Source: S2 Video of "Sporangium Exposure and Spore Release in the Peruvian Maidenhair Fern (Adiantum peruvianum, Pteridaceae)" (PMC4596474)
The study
The authors examine how this fern liberates its spores. Sporangia (spore capsules) are borne on the undersides of false indusia, which are kidney-shaped marginal flaps a few millimetres long on the underside of the leaflets (pinnules). They combine time-lapse and high-speed filming with microscopy of the tissues.

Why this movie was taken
It is part of the description of how mature false indusia behave during water loss. A pinnule margin was cut off a greenhouse-grown plant and left to dry. The dark brown flaps are mature false indusia (younger ones are light green); the green tissue is the pinnule. Single view, natural colour, no stain or fluorescent marker. One frame per minute, 155 frames, so about 154 min in total; no clock is printed. The blue grid in the background looks like millimetre paper, but the paper does not state this; false indusia average 4.4 mm long and 2.8 mm wide. Exact temperature and humidity for this recording are not given.

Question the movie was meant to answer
What, if anything, changes in the shape and position of mature false indusia, and in the sporangia they carry, as the cut margin dries, and when?

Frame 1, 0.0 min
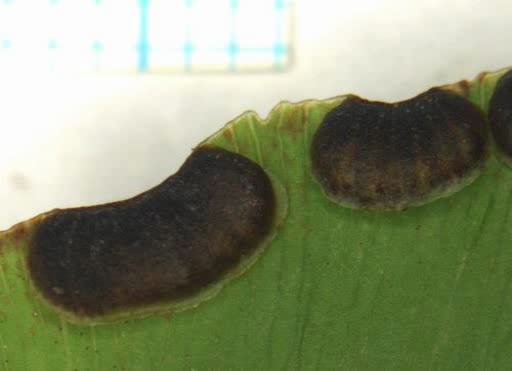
Each false indusium is a flap of pinnule margin folded back under the leaflet, joined to it along the concave outer edge and free along the convex inner edge. The sporangia sit on the flap's inner face, in the pocket between flap and lamina, so a closed flap shelters them while they mature. In leptosporangiate ferns generally, each sporangium has an annulus whose cells lose water, bend the capsule open and then snap back when the water under tension cavitates, flinging the spores. That catapult needs dry air and a clear path, and a closed flap would restrict both. The experiment asks whether drying also moves the flap, probably through unequal shrinkage of its cell layers or at its fold, and whether that exposes the sporangia.

At the start, the system is closed and still looks hydrated. Two whole mature flaps and part of a third lie against a green, smooth lamina, their thin pale free rims following its surface with no obvious gap. Their dark brown colour marks maturity, and their smooth, gently rounded faces show no marked wrinkling or curling. No sporangia are visible, so their state cannot be judged yet, and neither can water content be measured directly from this view.

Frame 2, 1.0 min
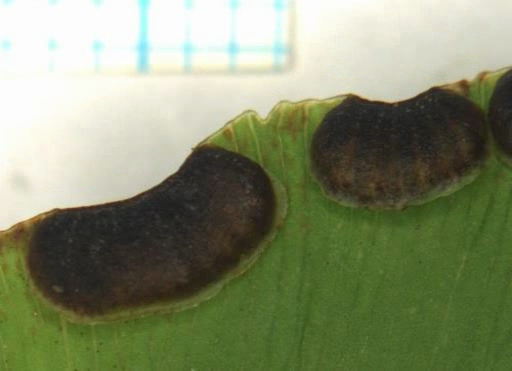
The flaps stay closed through the first minute after the recording starts. Both whole false indusia keep their outline and rounded faces, their pale free rims still follow the lamina, and no sporangia come into view. The smaller flap's rim and faint ribbing look marginally different, but not by enough to count as movement.

The cut margin is presumably already losing water, since cutting ends its supply from the rest of the plant. A minute of evaporation has probably not yet drawn enough water from the flap or fold tissue to create a bending strain, or the small loss is being absorbed by falling turgor without visible deformation. The lack of any immediate recoil also gives no sign that cutting by itself springs the flaps open, although the time between cutting and the first frame is unknown.

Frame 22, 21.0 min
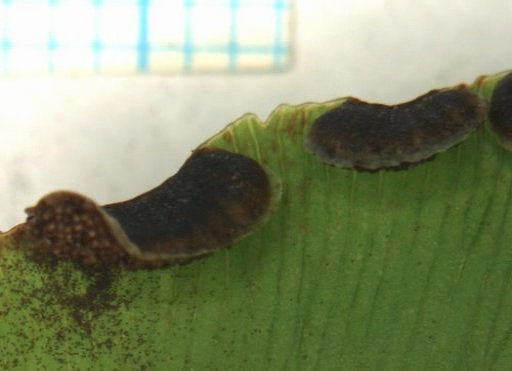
Drying now opens the false indusia, and spores escape almost as soon as the rims stir. Both whole flaps narrow progressively as their free rims lift toward the leaflet margin, while the attached edges stay put and the lamina barely changes shape, placing the bending in the flap or its fold. The rims begin to draw back at about 3 to 5 min. The larger flap then peels from one end: its rim rises clear by 14, bares packed brown sporangia from about 15 and tips that end past the margin by 21. The smaller flap lifts more evenly, showing only a dark strip beneath its rim.

The flap's outer tissues probably shrink more than its inner face, curling it outward. Drying at the fold could help but is probably not needed, since in the same study a mature flap cut free of the leaflet also curls as it dries.

Dark particles, most likely spores, begin to accumulate beside one end of the larger flap from about 2 to 3 min, while its rim looks closed, and multiply steadily from 7 min. A slight gap therefore seems enough for release, softening my earlier emphasis on exposure. Their millimetre-scale scatter fits catapulting, but individual firings are not resolved. The smaller flap gains almost none.

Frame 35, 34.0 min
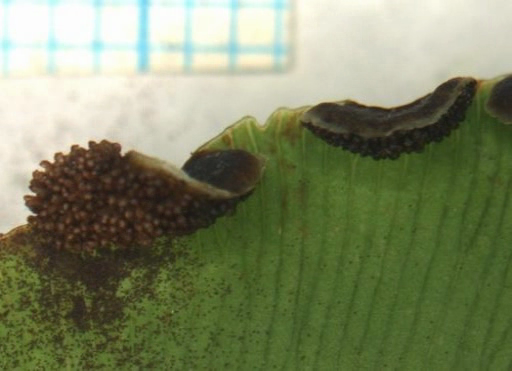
The larger false indusium turns progressively inside out as its bend travels along the flap, leaving only the far end folded by 34 min. Its sporangium-bearing face bulges past the leaflet margin, and the sporangia spread apart along the outer edge, where some show hooked, open-looking outlines from about 28 to 30 min. The smaller flap draws its rim back almost evenly, baring a row of sporangia by 25 to 28 min and a broad band by 34. Drying probably advances from one end of the larger flap but more uniformly across the smaller.

Spores thicken beside the larger flap, whose long-exposed sporangia are pale brown. Newly bared sporangia, including those of the smaller flap, are darker with few spores nearby, so they are probably still full, though shade could contribute. This qualifies my earlier note: a gap alone does not guarantee release, and the sporangia probably must also dry. The smaller flap's opening without obvious discharge also argues against firing sporangia pushing the flaps open.

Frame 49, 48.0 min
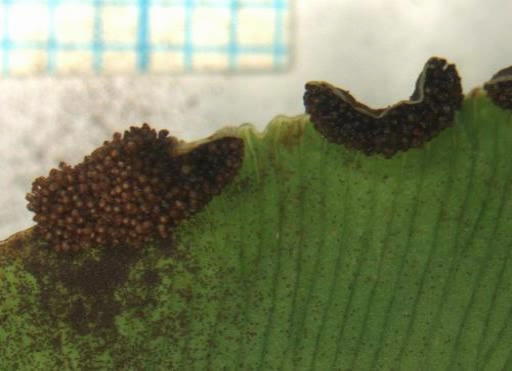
The remaining folded parts of both false indusia now turn out, completing the exposure of their sporangium-bearing faces. In the larger flap, the last pocket narrows to a slit by about 43 min and is gone by 48, while the end that opened first sinks back past the margin, so drying tissue probably keeps curling after the flap is open. The smaller flap everts along its whole length by about 46 min. Its ends swing outward and its rim kinks, probably because the curl meets resistance from the curved attachment. The third flap also shows sporangia by 48 min, making eversion a shared response.

Release still lags exposure. Spores thicken around the larger flap, including beyond the margin, but remain sparse beside the smaller one, whose sporangia stay dark about 20 min after first appearing. Now that no overhang covers them, shade explains this less well; incomplete drying is more likely, though maturity may differ. The lamina margin between the flaps is also beginning to pucker, suggesting water loss there too.

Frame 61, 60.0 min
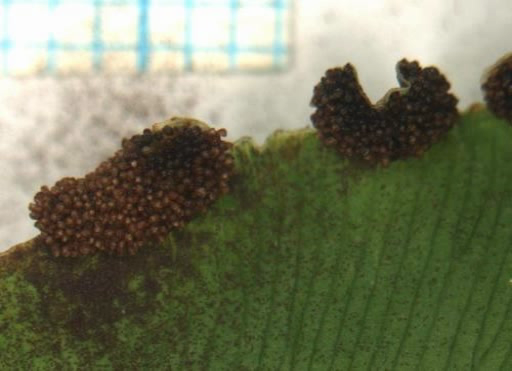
The false indusia keep bending after they open, and the smaller one now begins to look like a spore source. Its two ends swing steadily toward each other, more than halving the gap between them and deepening the kink in its pale rim. The flap is probably shortening along its length as well as curling across its width, though ends rolling backward could add to this. The larger flap's far end is still turning out at 60 min, with an arc of pale rim showing beyond its sporangia, so I called its exposure complete too early.

Sporangia on the smaller flap turn paler brown gradually from about 50 min, first along the edge over the lamina, clearly by 54 to 56. Specks near that edge roughly double between 46 and 54 min, and spores thicken just beside it by 58 to 60 min. The lag between exposure and release therefore fits delayed drying better than immaturity. Some spores may have come from the larger flap, whose far end also pales as spores accumulate on the lamina nearby.

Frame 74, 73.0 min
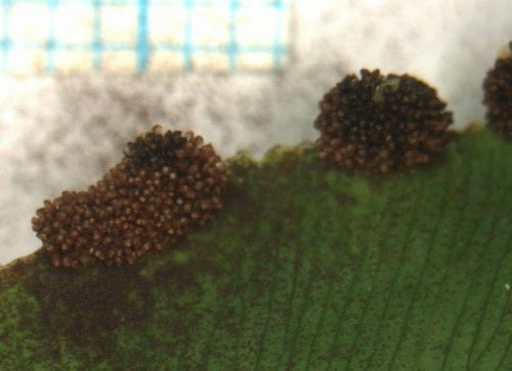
The smaller false indusium finishes folding back on itself as it dries, turning a kidney-shaped flap into a dome with sporangia outside. Its two ends close the gap steadily and meet by about 73 min, leaving only a scrap of pale rim visible. The flap's overall breadth hardly falls, so my earlier emphasis on shortening needs correcting: backward bending, perhaps with local shrinkage near the rim, explains the closure better. The larger flap also completes its turn, its last pale arc of rim shrinking out of view by about 68 min. Furrows open between sporangium rows on the domed face, probably giving them more room to dry and swing.

Sporangia pale progressively from the lamina side toward the notch, and from about 69 to 73 min spores thicken on the lamina beside the flap and just beyond the margin. This strengthens the case that it is now discharging, although the larger flap may contribute. In the larger flap, the dark patch contracts to its outermost end. In both, sporangia near the free rim pale last, probably because they are still drying, so release spreads as a wave, not all at once.

The leaflet margin itself has crept inward by about half a grid square since 48 min, so the lamina is now shrinking or curling too.

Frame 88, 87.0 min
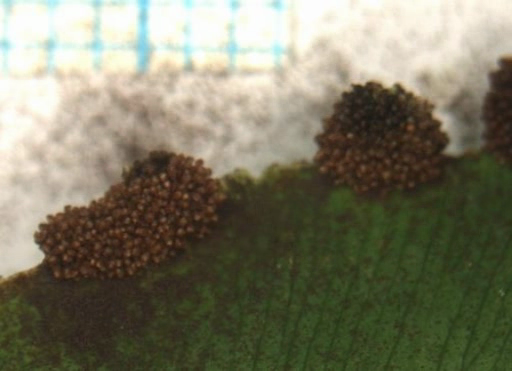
The sporangia carry on drying and discharging in a wave toward the free rim, while the false indusia keep rolling backward. On the smaller flap the paler, browner zone widens from the lamina side to cover about half the dome. The dark sporangia contract into a cap beside the rim, where a few turn bright ahead of their neighbours, so each capsule probably dries at its own pace within the wave. The dome's outer end tapers and the last pale rim almost disappears by 85 to 87 min. Some dark sporangia are therefore probably turning out of view, and the shrinking cap slightly overstates drying.

Dark spore clouds now build beyond the smaller flap and in the gap beside the third, where one is already visible by about 79 min and thickens to 87. This fits nearby discharge better than stray spores from the larger flap, though the third flap, now browner, may contribute. The larger flap retains dark sporangia only at its outermost end, with spores thickening just beyond.

The leaflet margin keeps receding against the fixed grid, by about another third of a square, probably as the lamina curls or shrinks.

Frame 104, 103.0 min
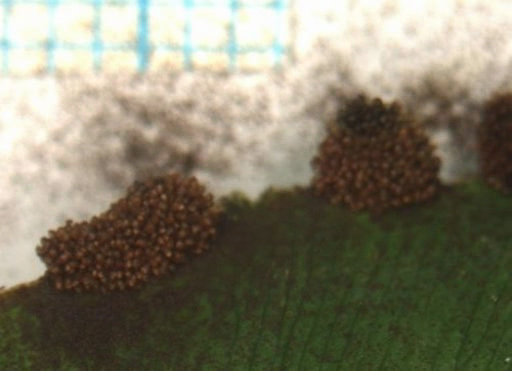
The last dark sporangia are drying out, bringing the discharge wave almost to its end on the larger false indusium. Its remaining dark patch, at the outermost end, browns until it is hard to distinguish by 98 to 103 min, as a dense spore cloud builds just beyond.

On the smaller flap, the dark cap shrinks from about half the dome to its outer tip. It clears first on the side facing the third flap, so the wave also runs sideways. Spores thicken beyond that side, most strongly from 98 to 103 min, though the third flap may contribute. The dome keeps nearly the same size and outline, so sporangia turning out of view now explain less of the cap's shrinkage, and most of it is probably drying and discharge.

The flaps have nearly stopped changing shape, but the leaflet margin keeps receding, by roughly half a grid square near the smaller flap, carrying them with it. The lamina is also darker than before, probably because settled spores coat it and it tilts as it curls. Drying alone is a poor explanation, since leaflet pieces drying in the same study's other recording grow paler.

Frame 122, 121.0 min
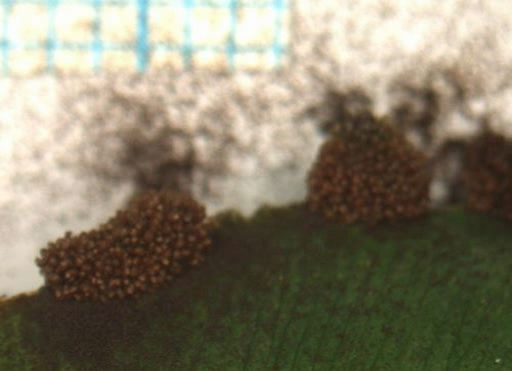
The smaller false indusium is finishing its discharge, as the last moist sporangia at its outer tip dry out. Their dark cap stays distinct until about 109 min, then breaks up into a mottled olive-brown patch by 118 to 121, although poor focus there blurs the last stages. Dense spore tufts form on both sides of the tip and, from about 112 min, an arching clump in the gap beside the third flap, which is probably discharging too. Not all this structure is fresh release: between 104 and 105 min, loose spores beyond the tip and beside the third flap regroup within a single frame, leaving a bare patch among darker clumps. The spores probably cling together and are shifted by air movement, a jolt or static charge.

The larger flap looks spent, with almost uniformly brown sporangia. The dense spores just beyond it may be late release, but its retreat also uncovers spores already lying there, so my earlier use of cloud density as a measure of current discharge needs caution.

The leaflet margin recedes by another quarter to third of a grid square and draws the flaps slightly closer together. Flap shape hardly changes, so the lamina is probably still shrinking or curling.

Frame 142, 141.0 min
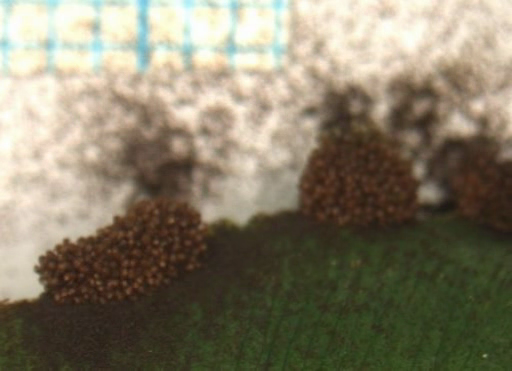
Spore release is tapering off, and slow shrinkage or curling of the lamina is now the main movement. On the smaller false indusium, the last dark sporangia at the outer tip fade to a small olive-brown patch, though blur hides whether all have opened. The tufts beyond it thicken little and hold their place against the grid as the flap draws away, so those spores lie on the surface behind and are not stuck to the sporangia. A round clump between the two whole flaps stands out abruptly between 133 and 134 min, mainly because its surroundings clear while the clump itself barely darkens. Spores already lying there were therefore regrouped within a minute, probably by air movement or static charge, and this is not good evidence of late release. The third flap's sporangia look browner, though its movement into view contributes.

The flaps keep their everted forms. The lamina closes up along its length more than across it: the smaller flap moves just under a fifth of a grid square toward the larger, about four times as far as the larger moves, narrowing the space between them. That steady deformation fits continued water loss from the leaflet after the flaps have finished bending.

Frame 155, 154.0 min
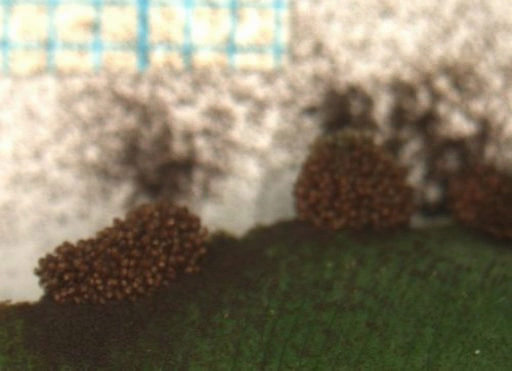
The false indusia have finished their response, while the lamina still creeps slowly, probably as it goes on drying. Both whole flaps keep their everted shape to the end. The smaller one is carried about an eighth of a grid square toward the larger flap and the leaflet interior, while the larger barely moves. The third flap is drawn in too, uncovering spores lying behind it.

On the smaller flap, the olive patch narrows to a thin band at the tip. It persists, so a few sporangia there may remain unopened, or may simply be turned edge-on. The round spore clump between the whole flaps loses part of its edge by about 148 min but its core stays, and neighbouring clumps rearrange with little net thickening. These loose deposits were probably disturbed by air or by a few late-landing spores.

Over the movie, flap opening took roughly the first hour and its final curl slightly longer. Sporangium drying and release followed as a wave, so eversion probably exposes sporangia to dry air while their own drying times discharge.

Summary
Each false indusium is a folded margin flap carrying sporangia on its inner face. As it dries, it turns inside out, probably through unequal shrinkage of its layers, while the sporangia discharge on their own schedule. The flaps began closed. Their rims began to draw back at about 3 to 5 min, with probable spores beside the larger one from 2 to 3 min. The larger flap peeled from one end, clearly by 14 min. By 34 min only its far end stayed folded, and its last rim turned out of view near 68 min. The smaller flap opened evenly, was everted by about 46 min, and curled into a dome by 73 min.

On the smaller flap, exposed sporangia stayed dark, then paled from about 50 min. On both, paling swept as a wave that reached the free rim last, as spores accumulated nearby. The larger flap looked spent around 103 min; the smaller neared completion around 121 to 141 min. The leaflet margin receded from about 45 min to the end, probably as the lamina lost water and curled. The lamina also darkened until about 110 min, probably from settled spores and tilting. Air-driven catapulting by the annulus is known from other ferns; individual firings were not resolved here.

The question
The movie answers this clearly for flap position and shape, and partly for the sporangia. Mature flaps are closed at 0 min, half open at 34 and everted by 73, so they lift, roll backward and carry sporangia from a covered pocket to an outward-facing surface. Opening takes roughly the first hour. Sporangia spread apart, pale progressively and apparently discharge, as the 73, 103 and 154 min frames show, though a thin olive band remains on the smaller flap. Capsule opening and spore ejection are inferred from colour and deposits, and some deposits regroup abruptly at 104 to 105 and 133 to 134 min without clear new release. In the same study's other recordings a green young flap turns out without shedding spores, and a mature flap cut free of its leaflet still curls, so neither spore firing nor the lamina seems needed. One drying margin, with no hydrated control or rewetting, cannot prove cause or reversibility.

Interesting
1. Sporangia near the free rim pale last, although the rim lifts first. Water supply, maturity or airflow may set the order. The pattern is fairly certain, its cause is not. Stage sporangia histologically and film them at controlled humidity.

2. The larger flap unzips from one end, whereas the smaller lifts evenly. Flap length alone is unlikely to decide this, since a short, broad mature flap in another recording of the study also peels from one end; uneven drying from the cut or uneven maturity may matter more. The difference is clear, but rests on few flaps. Film many flaps of different lengths, varying the cut position.

3. Probable spores appear beside the larger flap at about 2 to 3 min, before its sporangia are visible, while the smaller flap's sporangia stay dark for nearly 30 min after exposure, as mature flaps in the study's other recordings also stay dark at first. Sporangial readiness, more than exposure, may limit release. I am moderately confident, since the early particles are not identified and spore sources overlap. Isolate single flaps, trap spores each minute, and compare flaps held shut with flaps opened by hand at matched humidity.

